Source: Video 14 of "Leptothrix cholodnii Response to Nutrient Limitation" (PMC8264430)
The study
The authors grow Leptothrix cholodnii, a bacterium that can form chains of cells wrapped in a self-secreted sheath, in media lacking chosen nutrients, and image how growth and filaments respond. Most of the work uses thin microfluidic chambers; some uses standing liquid cultures.

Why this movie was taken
It belongs to the standing-culture experiments, and looks at the air-liquid interface. The caption gives strain SP-6. Left well: MSVP, the complete synthetic medium. Right well: MSVP-C-Ca, the same medium without its carbon source (sodium pyruvate) and without added calcium. The methods describe 2 mL of culture in a 24-well dish on a zoom microscope with a heater; the caption says glass bottom dish. Greyscale transmitted-light view, no fluorescent marker. One frame every 15 min; the printed clock runs from 00:00 to 12:00 (h:min). Scale bar 1000 µm. "C4" is moulded into the plate. The paper does not say what the dark clumps present at the start are.

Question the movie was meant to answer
What, if anything, changes at the air-liquid interface over time in each medium, and do the two wells differ?

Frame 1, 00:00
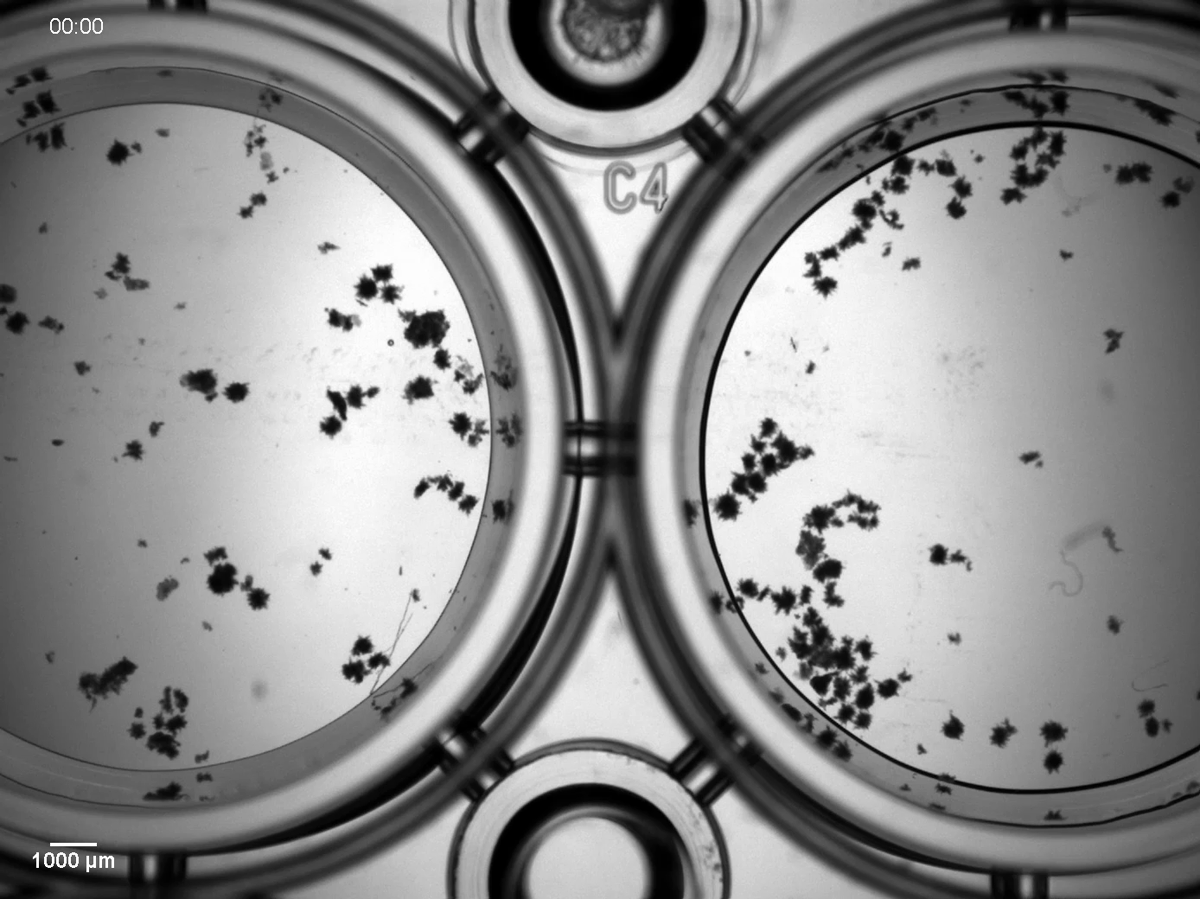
*Leptothrix cholodnii* SP-6 is an aerobic bacterium whose rod-shaped cells can stay joined end to end after division, in a sheath they secrete as fine fibrils. The sheath holds cells in chains and lets filaments stick and entangle. In standing medium oxygen enters from above, so the air-liquid interface is a favourable place for an aerobe, and in other bacteria cells and matrix gathered there can knit into a floating film, a pellicle.

The experiment asks what this population does at that interface with complete medium (left), or without pyruvate, its carbon and energy source, and added calcium (right). Calcium often stabilises matrices and adhesion, but because both are withheld, any difference cannot be assigned to one alone.

At 00:00 neither well shows a continuous film: the liquid between the clumps is clear. Dense, ragged clumps, many about half a millimetre across, are already present in both. They are probably tangled filaments carried over with the inoculum, though precipitate is possible, and this view does not show whether they float or rest on the bottom. The nutrient-deprived well starts with more clumps in view, crowded toward its rim, so clump number alone will not measure the response. Individual cells are too small to resolve here.

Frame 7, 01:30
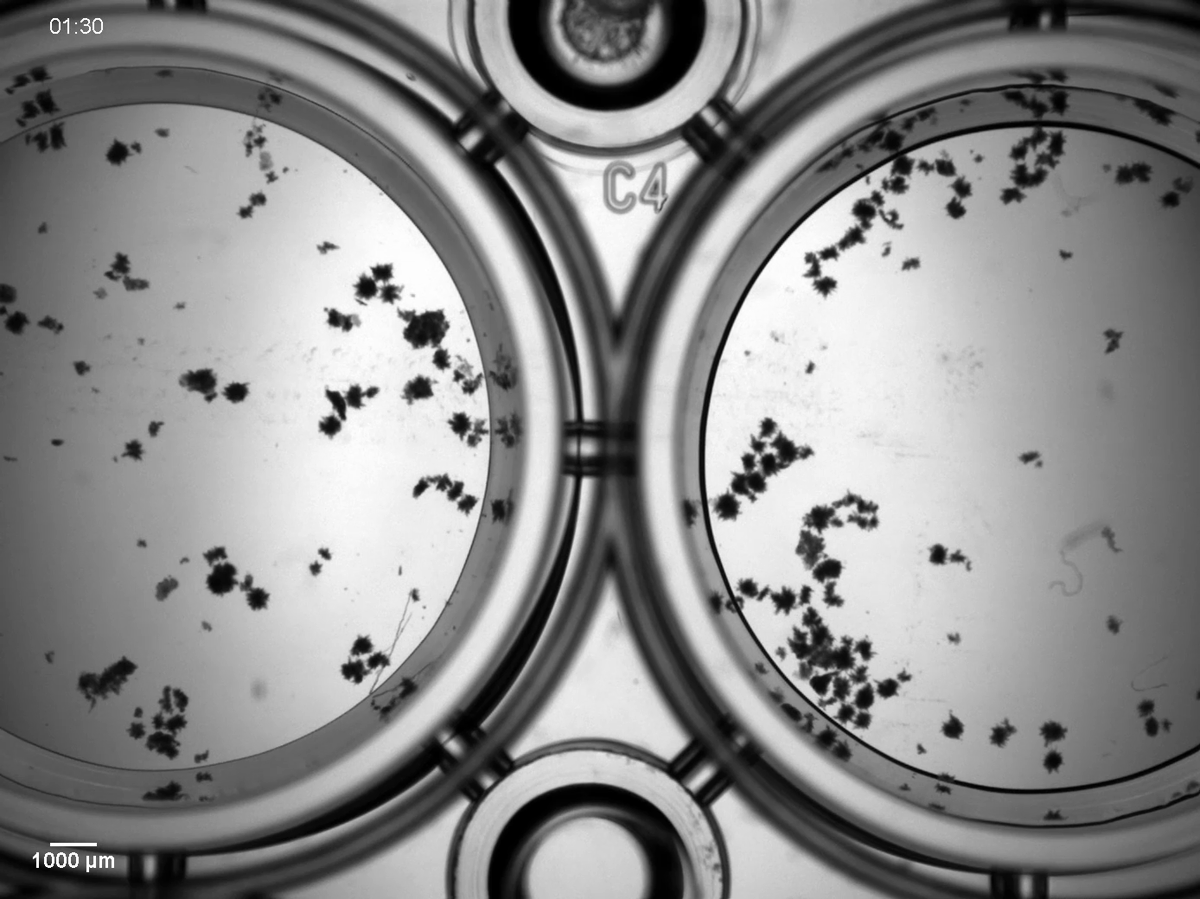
Neither population has visibly built anything at the air-liquid interface in the first 90 minutes. The liquid between the clumps stays clear in both media and the clumps keep their positions, apart from the loss of a few tiny specks.

The clumps themselves are beginning to differ. In complete medium they fill out slightly and block about 9% more light than at the start; without pyruvate and added calcium they block about 10% less. Most scratches on the plate keep their contrast, so a general loss of focus is unlikely, but the change is too small for the eye and needs more time to be trusted. It could mean that fed clumps are gaining cells and sheath while deprived ones loosen, or that a precipitate is growing in one medium and dissolving in the other.

Single cells and thin filaments fall below this view's resolution. In the companion bottom-surface movie of the same two media (Supplementary Movie 13), fed filaments are already lengthening by 01:30 while deprived ones hardly do, so clear liquid here does not mean idle cells. The clumps' failure to drift suggests that most rest on or stick to the bottom, though still liquid could also hold them.

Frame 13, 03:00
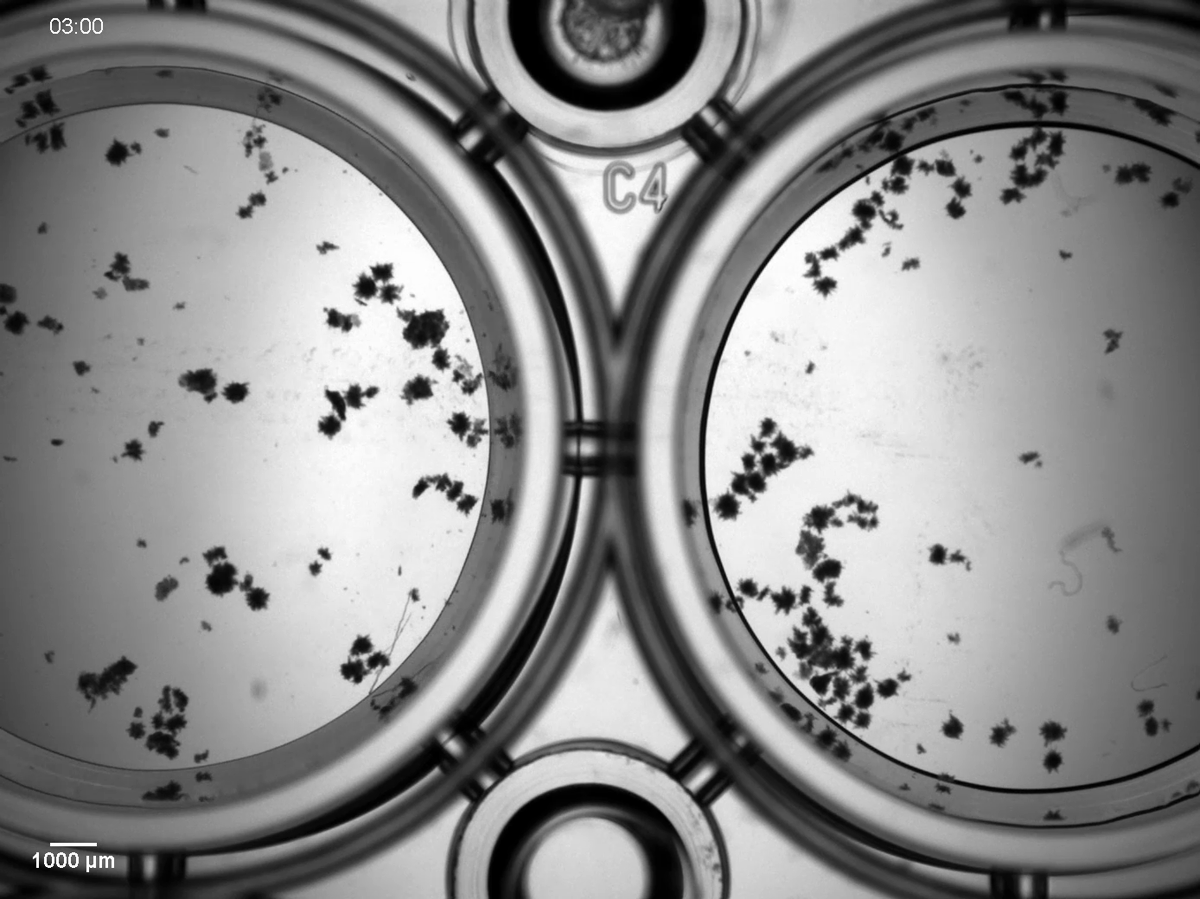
The clumps of the two populations are now diverging, although neither population has built a film by 3 h: the liquid between the clumps is still essentially clear in both media. Clumps in complete medium have thickened and block about a fifth more light than at the start, while those without pyruvate and added calcium have thinned and block about a fifth less. The change is gradual and runs in opposite directions in neighbouring wells under the same lamp, which favours a response to the medium over an effect of the camera.

If the clumps are tangled filaments, the fed ones are probably adding cells and sheath on pyruvate. The deprived ones could be shedding loosely bound material, since calcium often helps bridge matrix polymers, or using up their own reserves. A calcium-containing precipitate that grows in one medium and dissolves in the other would look much the same.

In the companion bottom-surface movie, fed filaments are several times their starting length by 3 h and deprived ones have barely grown. The fed population is therefore probably already growing here too, but has not yet entangled enough material to be seen between the clumps. The clumps' fixed positions again favour resting on or sticking to the bottom.

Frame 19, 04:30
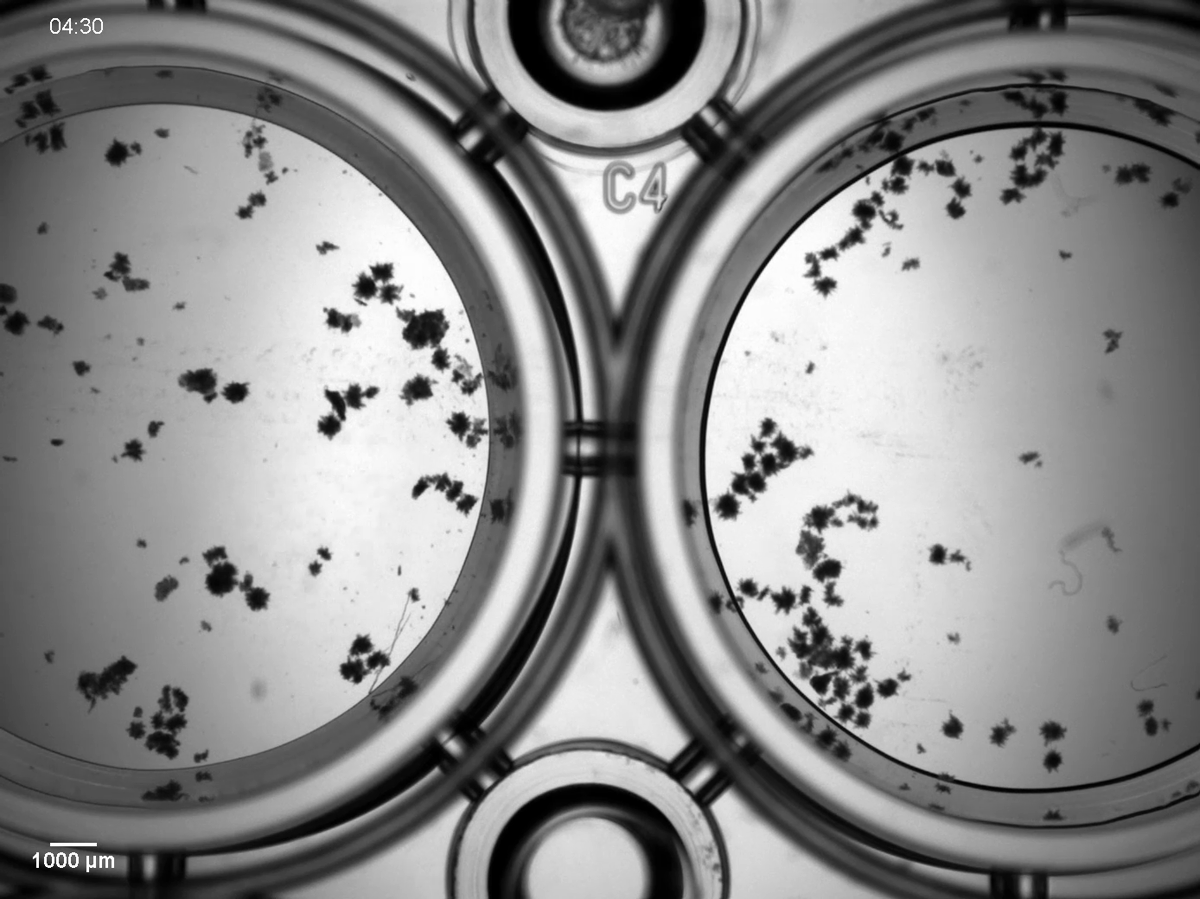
The population in complete medium is starting to gather diffuse material between 3 h and 4.5 h. From about 03:45 an extremely faint mottling appears in the liquid in the lower middle of the well, hard to see without raising the contrast, and it strengthens to 04:30 while the same measure in the deprived well stays flat. The liquid there now passes about 1% less light, a hint that cells and filaments are becoming dense enough to scatter it.

The clumps keep their places but not their size. By 04:30 fed clumps block about 30% more light than at the start and cover nearly 30% more area, which is roughly a 13% gain in diameter; deprived clumps block about a quarter less and look thinner. Growth of cells and sheath in one well and loss of material in the other would explain this, as would a precipitate growing and dissolving.

A long lag in the fed cells is unlikely. In the companion bottom-surface movie their filaments lengthen steadily through these hours, with no pause at the start, while deprived cells stay short. The delay before anything shows here is therefore mostly the time that growing chains need to become dense and entangled enough to be seen.

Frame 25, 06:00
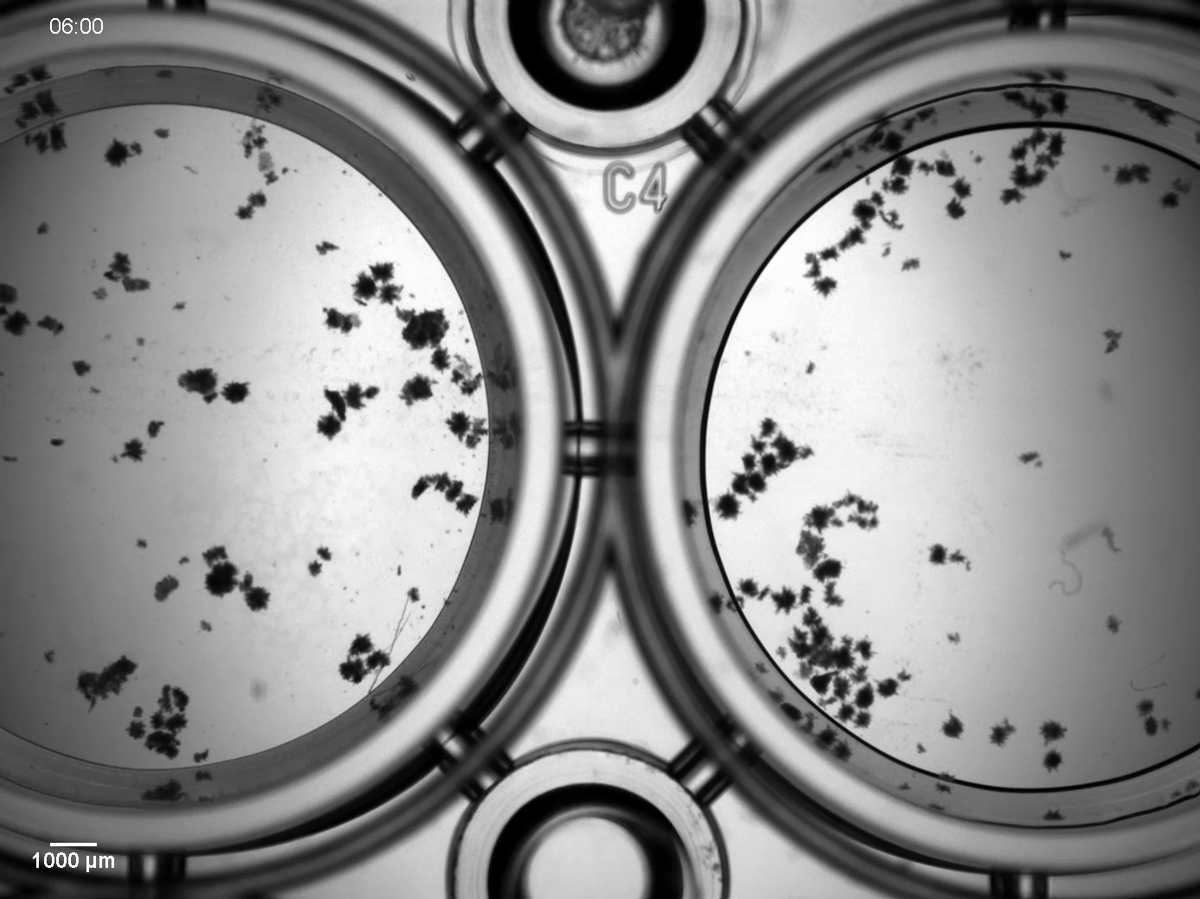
The population in complete medium is spreading and strengthening its diffuse material. The faint mottling that was just detectable at 04:30 becomes visible by eye by about 05:30 to 06:00, and at 06:00 patches of it occupy nearly a fifth of the open liquid, centred on the lower middle of the well, where about 3% of the light is now lost. The deprived well shows no comparable texture.

The mottling is probably a patchy accumulation of cells and sheathed filaments, dense enough to scatter light although no single filament is resolved. It does not form halos round the clumps, so it more likely comes from dispersed cells that have been dividing on pyruvate and beginning to entangle. Fragments shed from clumps could add to it: in a close relative of this strain, short ensheathed fragments break off clumps, move away and aggregate again (PMC5037351). A position at the oxygen-rich surface would fit an early pellicle, but this projection cannot separate surface film from growth in the liquid or on the bottom.

The clumps stay in place and go on diverging: fed ones block about 40% more light than at the start, deprived ones about a third less.

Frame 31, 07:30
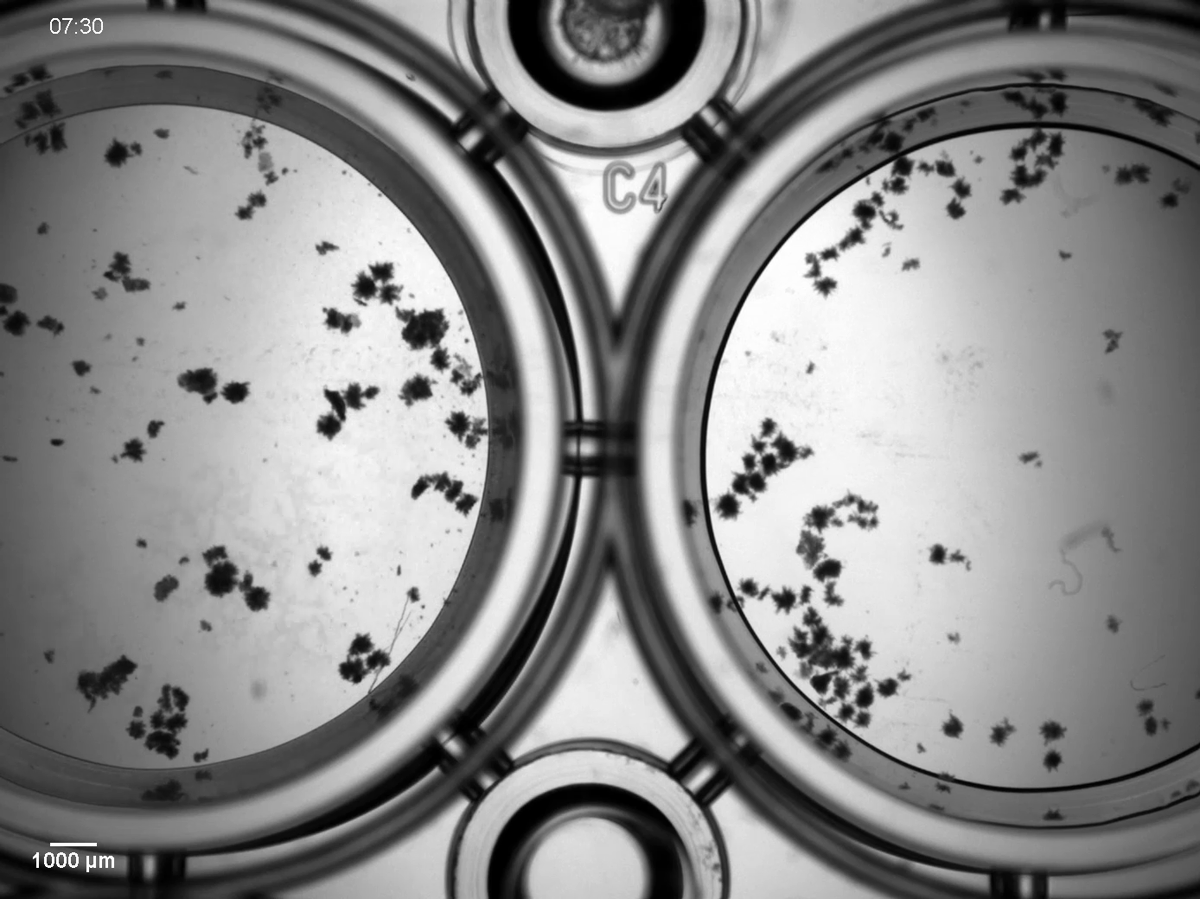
The population in complete medium is building its diffuse material into broader, connected patches. Between 06:00 and 07:30 they double from about a fifth to more than a third of the open liquid and gain contrast steadily in the lower middle of the well.

The patches are also beginning to hold together. Early in the interval their pattern cannot be followed from one frame to the next, but from about 06:45 those in the lower middle keep a recognisable pattern while sliding together toward the well centre, roughly 0.4 mm every 15 min. The dense clumps do not move, so the new material is not anchored with them; it is floating or suspended and is carried by slow flow, perhaps driven by warming or evaporation.

Underneath, cells fed by pyruvate are probably dividing into longer sheathed chains that collide, stick and entangle. Swimming toward oxygen could also gather existing cells without growth. A pattern that survives transport fits chains starting to link into an early pellicle, though the depth is unresolved.

The deprived population shows no such texture, and its clumps keep paling. The two wells now clearly differ; lack of carbon, calcium or both could explain it.

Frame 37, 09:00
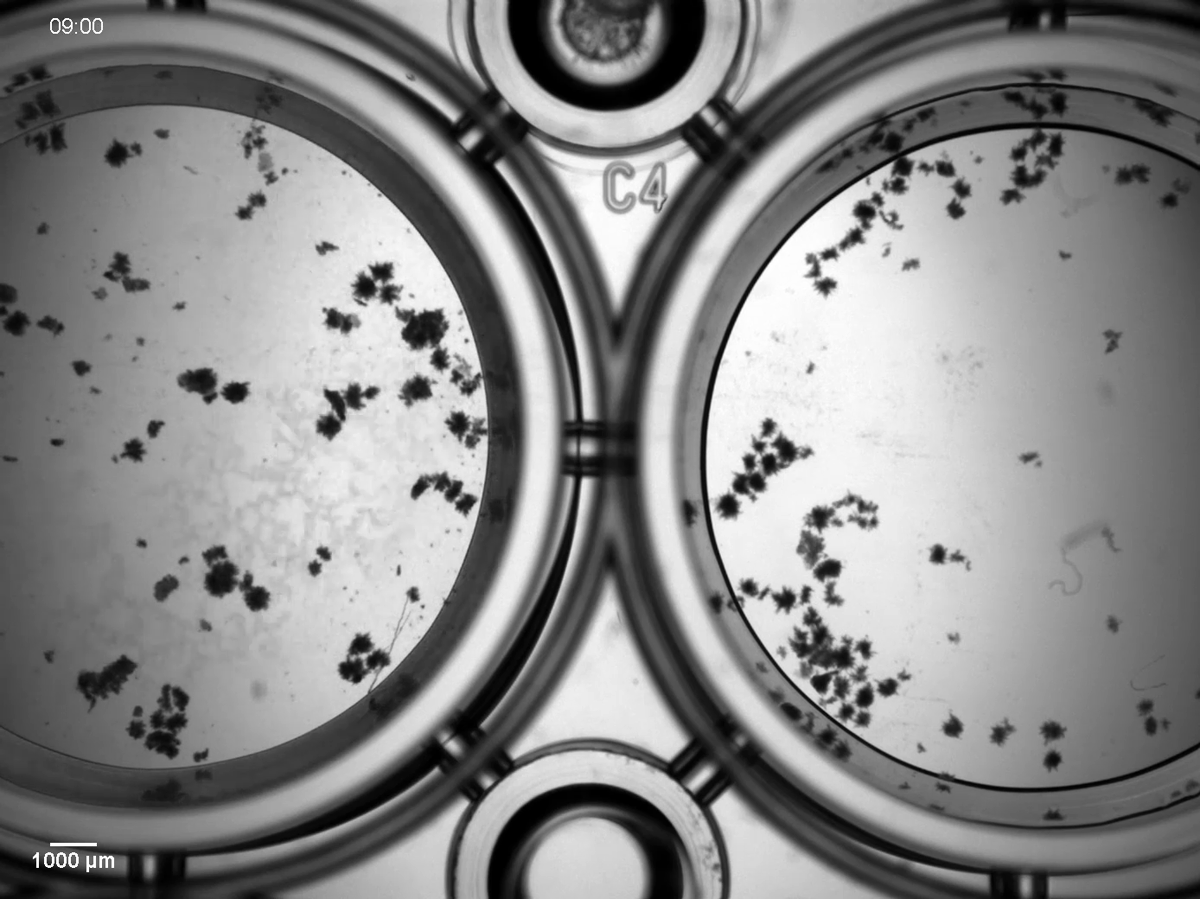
The population in complete medium is organising its diffuse material into a web that moves as one piece. Between 07:30 and 09:00 the patches join into branching strands, about 0.14 mm wide, around clearer gaps a few hundred micrometres across, and the texture grows from over a third to about 60% of the open liquid. From about 08:00 the whole web wheels slowly round a point near the middle of the well, anticlockwise as filmed, by roughly 4° every 15 min, or 15 to 20 µm/min for typical strands. Its loops and branches stay recognisable as they go, while the clumps stay put.

Sticky sheath fibrils would let colliding chains hold together like this, and growth on pyruvate probably keeps adding chains. In a close relative, short ensheathed fragments aggregate and then elongate again inside the aggregate (PMC5037351). Crowding by swimming cells remains an alternative: dense *Bacillus subtilis* suspensions make dark, oxygen-guided plumes of similar spacing, but those wander and merge (PMC12806025), whereas this pattern keeps its arrangement for tens of minutes.

The rotation itself probably comes from slow flow in the liquid, not from the cells. Depth remains unresolved. The deprived population forms no web.

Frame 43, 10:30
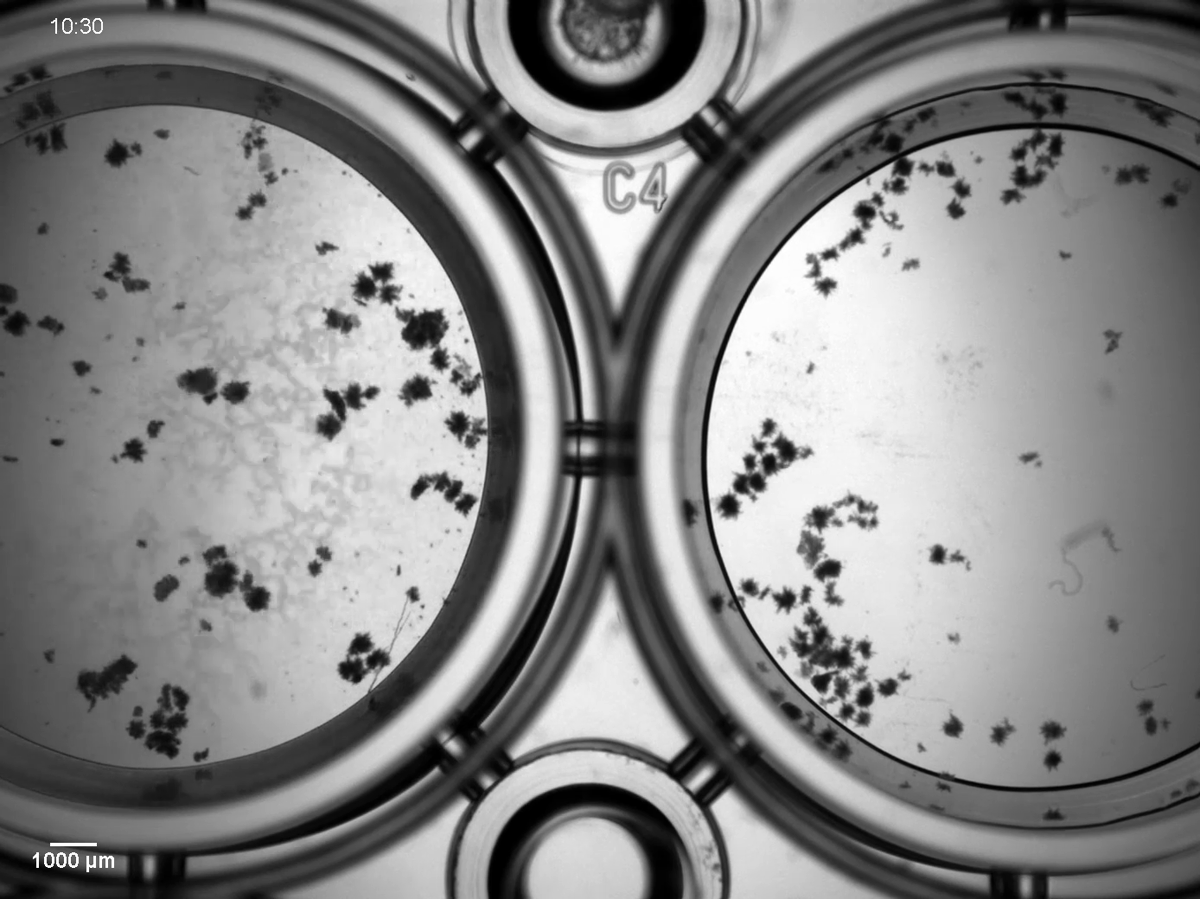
The web built by the population in complete medium is being swept around the well while it thickens. Between 09:00 and 10:30 it turns by nearly 50° in the same sense about a point near the middle, speeding up from about 5° to 11° per 15 min, so that typical strands travel 20 to 50 µm/min past the stationary clumps. This turning carries the web 2 to 3 mm beyond the centre, into liquid that had looked clear.

Transport therefore explains most of the advance; filaments lengthening from the old edge could hardly cover that distance in 90 minutes. Local accumulation goes on as well, because the web darkens as it travels and its texture now covers close to 90% of the open liquid. The strands become denser but stay about 0.14 mm wide, which fits chains packing into existing strands, and by 10:30 the network is more broken up, with short islands beside wider gaps, perhaps because the faster flow stretches it.

Most of the pattern can be followed from one frame to the next, so the web has some cohesion, yet it deforms under flow and is not a rigid, continuous pellicle. What drives the flow is not shown; uneven warming or evaporation is a reasonable guess. The deprived population still shows no web.

